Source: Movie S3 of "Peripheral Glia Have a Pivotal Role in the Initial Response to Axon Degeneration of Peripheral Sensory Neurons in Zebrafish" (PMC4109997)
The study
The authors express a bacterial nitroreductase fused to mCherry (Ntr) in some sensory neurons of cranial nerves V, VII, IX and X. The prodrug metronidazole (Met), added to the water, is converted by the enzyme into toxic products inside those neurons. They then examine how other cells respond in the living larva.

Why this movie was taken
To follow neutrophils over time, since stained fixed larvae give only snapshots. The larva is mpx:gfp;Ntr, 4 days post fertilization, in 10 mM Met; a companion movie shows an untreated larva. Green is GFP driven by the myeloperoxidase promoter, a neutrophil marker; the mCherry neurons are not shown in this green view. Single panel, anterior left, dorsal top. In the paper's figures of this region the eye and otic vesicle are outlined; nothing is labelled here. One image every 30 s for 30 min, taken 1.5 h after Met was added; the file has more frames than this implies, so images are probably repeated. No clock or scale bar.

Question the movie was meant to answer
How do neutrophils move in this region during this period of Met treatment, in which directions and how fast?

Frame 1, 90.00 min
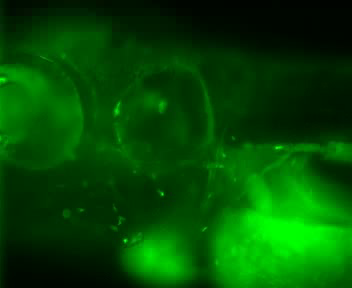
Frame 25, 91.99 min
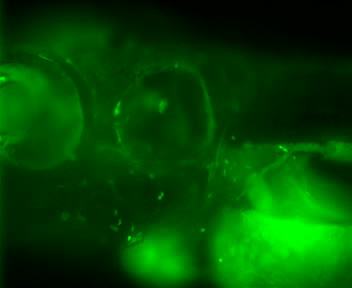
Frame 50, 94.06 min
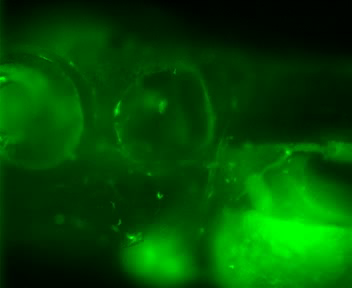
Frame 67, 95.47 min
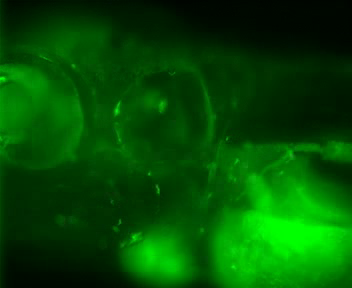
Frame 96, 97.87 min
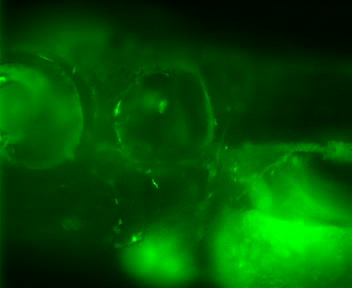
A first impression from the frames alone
Out-of-focus neutrophils may travel through the arches on long paths that the in-focus notes miss. Seen: early on, a faint round disc and a small sharp spot lie side by side; the spot softens into a second disc within about two minutes while cells elsewhere stay sharp. The discs approach, and from about 96.8 min only one irregular patch is clear. A disc then drifts slightly ventrally and trunkward to about 103 min, turns dorsally, and lies near the place where sharper thin arch cells appear at about 117-120 min. Inference: the discs are defocused neutrophils moving in depth, and one may return to the focal plane. If so, single-plane speeds are underestimates, and some cells that faded or appeared were changing depth. Identity through the near-merger at 96-97 min is uncertain.

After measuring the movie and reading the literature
A few blurred neutrophils probably change depth
A few faint round discs below the eye are best explained as ordinary neutrophils moving out of and back towards focus; one cell in an untreated fish does this clearly, so it is not peculiar to drug treatment, and its effect on measured speeds is untested.

No z-stack, GFP-negative larva or blur calibration exists for these movies, so depth is inferred from blur, and no bias in speed was measured. Within those limits, the first reader's main idea, that faint round discs in the pharyngeal arches are neutrophils outside the focal plane, is well supported for a small number of objects.

The clearest is one cell in the untreated larva (Movie S2). On compression keyframes alone its radius goes from 2.5 to 5.4 and back to 2.6 pixels, and its peak brightness from 52 to 14 and back to 64, in about 22 minutes. A sharp neighbour keeps its width. Its total light stays only roughly constant, dipping to 62% of the start before maximum blur. Reversible swelling of that size seems less likely than movement through focus. As it happens without metronidazole, such blurring does not require nerve damage; whether treatment changes its frequency was not measured.

Movie S3 gives weaker evidence: one compact spot blurs over about four minutes beside a sharp neighbour, and one disc tightens between 117 and 120 min. Light is not well conserved in either: the spot's fitted light more than doubles in haze, and the disc loses 36%. Of 13 S3 tracks, 4 become broad and 2 of those also have a compact phase; in S2 the numbers are 2 and 1 of 31. These are descriptive counts, because tracks break and mix.

Other measurements also counsel caution. A flat-topped profile, which I first took as a sign of defocus, also fits a compact cell, so I withdrew it. Eye sharpness in S2 declines while otic sharpness rises, so a slow tilt is possible, although it does not follow the cell's cycle. Passive movement of deep tissue is not excluded.

Two details of the original reading fail. The thin sharp cell at 116-120 min lies beside the disc in all nine images, so the disc did not become it. Nor can one cell be followed for 30 minutes: discs overlap at 96-105 min with excess light, and brightness and position jump again near 111 min.

The paper tracked these cells in 2D and reports velocity in pixels per second (Figure S3C); I found no mention of axial movement. That flat projection misleads neutrophil tracking is already published for directional statistics (PMC4963212), and reading depth from blur is known (PMC4630642). What remains is a modest technical caveat, with no evidence that the reported treatment difference is wrong.

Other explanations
1. Whole-field focus or stage drift, about 5%. For: slow sharpness changes in both movies, opposite in sign at eye and otic vesicle in S2. Against: the S2 cell blurs and recovers while a neighbour keeps its width.

2. Codec artefact, about 2%. For: blocky keyframe jumps. Against: size changes persist on keyframes alone.

3. Rounded or swollen cells in focus, about 8%. For: round outline, and the flat-top test cannot exclude it. Against: the S2 cell's area grows over four-fold and returns, with peak falling about four-fold and flux within about 62-113% of its starting value.

4. Passive carriage by deep tissue (jaw, heart, arches), about 15%. Few deep landmarks to test it. Against: in S3 the disc moves anteriorly while the adjacent spot moves trunkward at 92-93 min, then reverses; that is 1 pair of objects.

5. Autofluorescent GFP-negative cells, under 5%. No negative control. Against: 1 sharp GFP-bright spot blurs in S3 and 1 cell cycles in S2.

6. One cell followed for 30 min in S3: not established. Fitted flux of 4,500-7,400 against about 2,500 before suggests at least two overlapping cells, although haze inflates the fit, and another flux rise occurs at 110.5-112 min.

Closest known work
Nearest: PMC4963212 (opened). 3D tracks of zebrafish neutrophils and Drosophila haemocytes; ignoring z in an xy-projection produces artefacts in bias and persistence. Same: flat tracking of zebrafish neutrophils can mislead. Differs: 3D data on curved surfaces, directional statistics rather than speed, no defocus.

PMC4630642 (opened): out-of-focus pattern radius gives depth in an epifluorescence microscope. Same optical principle; differs: nanoparticles over microns, not cells.

PMC3758287 PhagoSight (opened in part): z-stack tracking of zebrafish neutrophils, the standard remedy; no 2D-versus-3D comparison in the passages read.

PMC4109997 (source, opened in part): does not discuss it.

Left as new: only the concrete example, one cell in S2 and a few objects in S3, in this paper's movies. Other hits were read only as abstracts.

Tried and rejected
- Flat-top (disc versus Gaussian) test: looked favourable in a check, but failed its check in a check, where a compact cell also preferred the disc. Withdrawn. Pixels are also correlated by compression, which inflates AIC.
- Automatic tracking for treated-versus-untreated rates: identities mix in S2; used only for counts with that warning.
- Otolith and anterior otic fits as focus references: hit their bounds.
- Disc fits during overlap (images 30, 42, 43; fluxes about 10,000-16,000) and S2 images 20, 24, 28: implausible, replaced by aperture measures.
- Estimating depth from an assumed numerical aperture: dropped, since objective and scale for this movie are not stated.
- Movie S1 as a control: red channel only.

